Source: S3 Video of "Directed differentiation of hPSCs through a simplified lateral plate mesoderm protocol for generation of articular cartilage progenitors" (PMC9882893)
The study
The authors design a serum-free, chemically defined protocol that directs human embryonic stem cells (lines Man-13 and Man-7) stepwise through mid-primitive streak and lateral plate mesoderm, aiming at cartilage and bone progenitors. As a check on the lateral plate stage, they also send some cells down a cardiac route.

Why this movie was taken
It is one of three videos of the cardiac-route cultures at day 11 of differentiation. From day 4, cells were cultured without the CHIR99021 (GSK3 inhibitor) pulse used at days 5-6 for limb-bud fate, then moved to cardiac differentiation medium. Single panel, greyscale, apparently transmitted light of living cells in a dish; no fluorescent marker or label is described or visible. Which of the two cell lines is shown is not stated. Frame interval, playback speed and scale are not given; many of the 284 frames are repeats (about 113 are distinct). The three videos share one caption; this one was identified by file order.

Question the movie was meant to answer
Do the cells in this culture show any movement over the recording, and if so, where, with what pattern over time, and is it the same across the field?

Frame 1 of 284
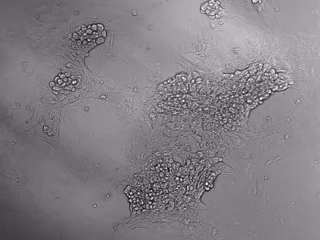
These cells began as human embryonic stem cells and were taken through mid-primitive streak to lateral plate mesoderm, the tissue that gives rise to the heart as well as limb skeleton. Without the limb-directing CHIR99021 pulse, and in cardiac medium, some should by day 11 have become cardiomyocytes. In other stem-cell cultures, young cardiomyocytes depolarise spontaneously; calcium enters, triggers further release from internal stores and drives sarcomere shortening. Gap junctions pass the excitation on, so a connected patch twitches together and drags its passive neighbours. Visible beating would therefore be a functional check that the mesoderm can make heart muscle.

Here the culture has sorted into two large multilayered aggregates of rounded, refractile cells, joined by a thinner cellular region, with several small clusters lying apart. Around them, flat, elongated cells spread sparsely over the dish, probably fibroblast-like or other mesodermal derivatives. The large aggregates have smoothly concave free edges drawn out to tapered anchor points, which suggests the tissue is under steady tension between adhesions. With no marker, shape cannot identify cardiomyocytes, and some of the rounded cells could be poorly attached or dying. A single frame cannot show contraction; the test is whether any aggregate shortens and relaxes repeatedly, and whether connected and isolated clusters move together.

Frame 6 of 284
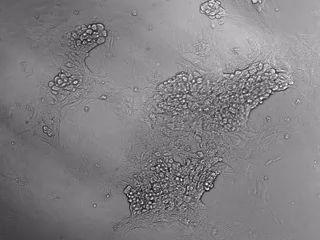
The small left-hand colony spreads outward and carries its attached neighbours with it, which fits contractile tissue relaxing from a shortened state. Its rounded cells move apart in both directions, adding about 6% to its area. Cells along the thin bridge toward the large aggregate shift away from the colony, and the little clump below it shifts outward. The cluster just above spreads almost as much, about 5%, so these two groups behave as one contractile unit rather than a source and a bystander. The isolated cluster at the upper border stays put, so this is not a moving dish or stage, and the two large aggregates show no clear change.

One plausible cause is that calcium is being pumped back into stores, so cross-bridges let go and stretched matrix and neighbouring cells recoil. The rounded cells may themselves be passengers on a contractile sheet beneath them. Pulling from outside could also stretch the pair, although displacement on opposite sides favours a source at or near them. One outward movement is not yet a beat: the colony must shorten and spread again.

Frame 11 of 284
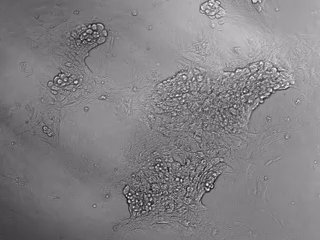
The two large aggregates now spread, as the small colony did earlier, so the movement involves most of the connected tissue. Both expand in all directions from their own centres, by roughly 8-9% in area. In the upper aggregate, the top edge shifts outward while the rounded cells along its lower margin move the opposite way, toward the bridge, and loosen into a flatter, wider array. The flat tissue just outside the aggregates is compressed by about 3%, and a cell in the bridge broadens between them, probably squeezed as both masses lengthen. Loose particles and the isolated cluster at the upper border barely move, which argues against stage drift or refocusing.

Opposed edge movements fit tissue recoiling from a shortened state as cross-bridges release, with elastic matrix and anchored neighbours pulling it back out. The small colony and the cluster above it only complete the spreading they had already begun, so their movement came before that of the large aggregates. That could reflect conduction delay, slower relaxation of a thicker mass, or separate pacemakers; one expansion cannot distinguish them. No repeat shortening has yet been shown.

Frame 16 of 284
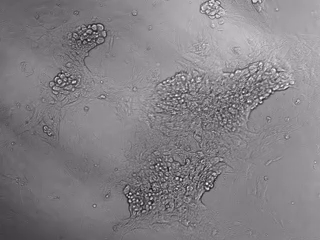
The tissue shortens again after spreading, the reversal expected of a beating sheet, but its parts are not equally far along. The left-hand colony and the cluster just above it have closed completely, back to the form they had before spreading. The two large aggregates are only about halfway back: the upper aggregate's upper edge has sunk and its lower rounded cells have drawn partly together, while its near side and the bridge cells are still displaced toward the colony. Loose particles hold still and the isolated cluster at the upper border moves almost imperceptibly, ruling out stage drift or a focus change as the main cause.

Probably a new calcium rise has re-engaged cross-bridges in cardiomyocytes within or beneath the rounded cells. Tissue still spread one moment is shortened at the next distinct image, faster than crawling or growth would allow. The colony spread first and has now closed first, so it runs ahead in both directions, which a difference in relaxation alone would not give. The strip of cells between the colony and the upper aggregate is tugged toward the colony as the colony shortens, so the two are at least mechanically joined. Excitation starting near the colony would explain the order, but one return does not establish a rhythm.

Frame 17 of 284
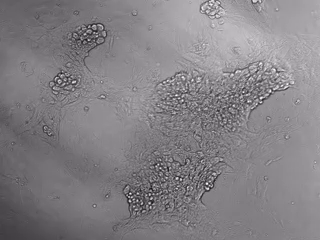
The tissue shows no visible change in this step. The left-hand colony stays fully closed, while the upper aggregate, the lower aggregate and the bridge cell stay in the same half-gathered state, with the lower rounded cells still partly spread.

This cannot be read as a sustained contraction, because many frames in this recording are repeats and this one is a copy of the last. It therefore holds a moment in the middle of the large aggregates' movement, when their edges would be travelling rather than resting, and not a peak at which cross-bridge force balances elastic load. The stillness neither supports nor weakens the case for shared excitation. The next distinct image should show whether the aggregates finish closing.

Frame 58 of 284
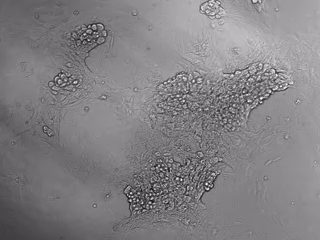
The aggregates now show repeated shortening and release, as expected if spontaneously active cardiomyocytes drive them. From their half-closed state they gather fully, spread, gather, spread again and gather once more. The bridge reports the same strain from the other side: its cell broadens and the cell at the lower aggregate's upper margin flattens whenever the aggregates spread, and both regain their narrower or rounder forms when the aggregates gather, so the bridge is compressed between two lengthening masses and stretched when they shorten. The compact and spread forms are each caught about equally often, so neither can be called the resting form from its duration.

The left-hand colony again leads: it is already mostly spread while the large aggregates are still compact. The same order on successive beats favours coupling, though separately paced regions are not excluded.

Anchor points, free edges and cell clusters are otherwise unchanged, so the movement is reversible strain rather than migration or growth. The isolated cluster at the upper border does not visibly take part, so activity is not uniform. Without a frame interval, the true beat rate remains unknown.

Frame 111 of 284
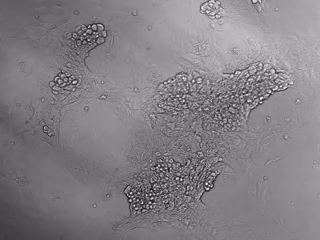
The culture keeps beating without lasting remodelling: after several cycles the aggregates have the same outlines, anchor points and packing, so each movement is elastic and almost fully recovered. The sequence is also kept. The left-hand colony spreads while the upper aggregate is still compact; then that aggregate's upper edge moves outward and its lower rounded cells loosen. The colony also closes first, before the aggregates gather. Separately paced regions would be expected to drift out of step, so this repeated order favours coupling between them, electrical through the connecting cells or mechanical through shared matrix.

The beats so far recur about every 18 frames, and laying them over one another shows an asymmetry: the aggregates gather roughly twice as fast as they spread. In single cardiomyocytes from human stem cells, contraction generally takes less time than relaxation (PMC3984432). The quick gathering is therefore probably the active twitch and the slower spreading the recoil as calcium is pumped away. With only three or four images per beat this rests on assembling many cycles, and a calcium or voltage signal would settle it.

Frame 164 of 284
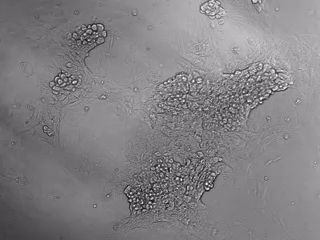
The connected tissue is still beating as one coupled unit, and more cycles have left no lasting mark. At the compact phase, the aggregates' outlines, cell packing, tapered anchors and bridge match the earlier state, so there is no visible sign of detachment, fatigue or net growth.

The left-hand colony again moves first, spreading while the upper aggregate is still compact and closing while it is still open. The lead is steady, about two frames on closing and nearly four on spreading in a beat of about 18. The aggregates pass from fully spread to fully gathered within one new image, whereas spreading is always caught partway. In cardiac muscle generally, force rises quickly after calcium release and falls more slowly as calcium is pumped away, so this asymmetry favours gathering as the active contraction, although coarse sampling limits the timing.

Cardiomyocytes within or beneath the aggregates probably shorten them, and stretched matrix and flat neighbouring tissue pull them out again. The steady order fits a pacemaker nearer the colony, but mechanical coupling remains possible. The isolated upper cluster still does not visibly join in.

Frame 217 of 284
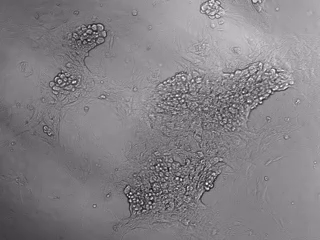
The cardiac-route tissue is still contracting rhythmically without visible remodelling. After more cycles the aggregates return to nearly the same packing, free edges and tapered anchors, so adhesions and matrix are storing and returning the strain elastically; at this moment they have almost, but not quite, finished gathering, while the colony is already closed. No new region has visibly joined in: the isolated upper cluster shows no beat of its own, either because it lacks cardiomyocytes or because it is not coupled to the beating sheet.

The order of movement holds through these beats. The left-hand colony is well spread while both large aggregates are still compact, and later it is fully closed while they are still fully spread. The colony's closing tugs the strip of cells between them toward itself, and the strip returns when the aggregates gather, as if each side pulls in turn. That pattern suits shortening as the active phase, because thin tissue transmits a pull better than a push. Recurrent cardiomyocyte activity remains the best explanation, but force itself is not reported here.

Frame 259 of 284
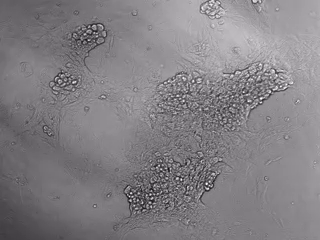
The cardiac-route tissue keeps beating in a reversible way, so whatever drives it, most likely spontaneously active cardiomyocytes, shows no visible loss of function by this late stage. Compact again, both aggregates have regained almost the same packing, concave edges and anchors. No new attachment, detachment or growth accompanies the intervening beats.

In each of the two cycles here, the upper aggregate's lower rounded cells spread into a looser array while the lower aggregate stretches at its upper margin. Both are caught partly and then fully open before gathering completely by the next new image. The left-hand colony still leads: it is half to two-thirds spread while the aggregates are compact, and half closed again while they are fully spread. This persistent lead keeps a pacemaker near the colony as a reasonable guess, with coupling holding the two in step.

Stepwise spreading with closure in a single step again suggests that gathering is the active contraction. The isolated upper cluster shows no beat of its own: beating is confined to the connected tissue, with smaller motion at its edges.

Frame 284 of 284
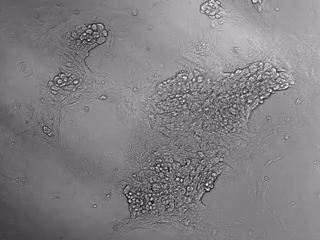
The cardiac-route tissue completes another beat and the recording ends partway into the next. The left-hand colony has fully spread, and both large aggregates are about half open, the upper aggregate's lower rounded cells loosening and the lower aggregate lengthening in step with it. In the beat just finished, the colony likewise spread while the aggregates were mostly compact, and it had closed again while they were still two-thirds open.

The colony's lead on both spreading and closing has therefore lasted to the end, while the two large aggregates move with no resolvable delay between them. A pacemaker near the colony, with excitation passing through gap junctions, fits, but faster local mechanics or a mechanical tug could produce the same order. The beats have also lengthened, to about 19.5 frames in the last third from about 18 before, and the colony has slowed with the aggregates, so they remain locked together.

Overall, the connected tissue beats repeatedly and recovers its shape, gathering faster than it spreads, while the isolated upper cluster shows no beat of its own. This supports functional cardiomyocytes from this mesoderm, although their identity still needs markers.

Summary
Cells from human embryonic stem cells, taken through lateral plate mesoderm and cardiac medium, beat here as a connected tissue. The simplest mechanism is spontaneous depolarisation, calcium release and sarcomere shortening, with strain stored and returned by matrix and neighbouring cells. This movie shows only the strain.

The tissue is compact at frame 1, and the left-hand colony and the cluster above it open by frame 6. The large aggregates are open at frame 11 and still about half displaced at frame 16, when the colony has already closed. Spread aggregates are about 9-10% larger in area than compact ones, and the colony about 7%; the flat tissue around the aggregates is compressed by 3-4% as they spread.

About 15 cycles occur over 284 frames. A new image comes only about every five frames, so each beat has three or four samples, but laying all beats over one another recovers the shape: the aggregates gather in roughly half the time they take to spread. Several times they go from fully spread to compact within one new image; they never do the reverse. Contraction is also shorter than relaxation in single stem-cell-derived cardiomyocytes (PMC3984432), so gathering is probably the contraction and spreading the relaxation. The compact form returns almost unchanged at frame 258, without lasting remodelling. At frame 284 the colony is open and both aggregates are half open.

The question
Yes: the cells move, repeatedly and reversibly. Movement involves the two large aggregates, their bridge, the left-hand colony and the cluster above it, with smaller displacement in attached neighbours. The isolated upper cluster shows only a faint displacement in time with the beat, about a tenth of that at the aggregates' edges, and is probably tugged passively. A loose particle well away from the tissue stays still, so the movement is neither uniform nor stage drift. The pattern is regular, about 18 frames per beat for the first two-thirds and about 19.5 in the last third.

The movie answers clearly whether and where, but only partly when: the real rate is unknown and aliasing cannot be excluded. A companion recording of the same kind of culture (S1 Video), with five or six images per beat, also gathers faster than it spreads, which makes a reversed order here unlikely. Cardiomyocyte identity is inferred.

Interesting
1. The left-hand colony and the cluster above it run ahead of the large aggregates on every resolved beat, by about two frames on closing and three to four on spreading, while the two aggregates move together. I am confident of the order and unsure of the cause. The pacemaker could lie there, but a lag of an eighth of a cycle is long: paced stem-cell cardiomyocyte sheets conduct at about 0.2 m/s (PMC7511828), which would cross a millimetre in about 5 ms. Slow conduction through poorly coupled flat cells, or entrainment by stretch, is possible; the strip between them is visibly tugged toward the colony when it closes. Fast calcium or voltage imaging, then cutting the strip or blocking gap junctions, would separate these.

2. The aggregates expand from their own centres while the flat tissue beyond them is compressed, and the reverse happens on closing. The upper aggregate's arm moves bodily because it lies far from that centre. With gathering as contraction, the force most likely comes from cells within or beneath the aggregates, with the flat rim stretched passively. I am sure of the movement and fairly sure of the source. Traction force microscopy and troponin T staining of this field would test it.

3. The beat slows by about 10% in the last third, in the colony and aggregates alike, and the companion recording slows too. Cooling on the microscope stage is a plausible cause, since clusters of stem-cell-derived cardiomyocytes slowed from 28 to 8 beats per minute between 36.8 and 26.8 °C (PMC10643565). I am fairly confident of the slowing and unsure of the cause. A longer, time-stamped recording at controlled temperature would test it.

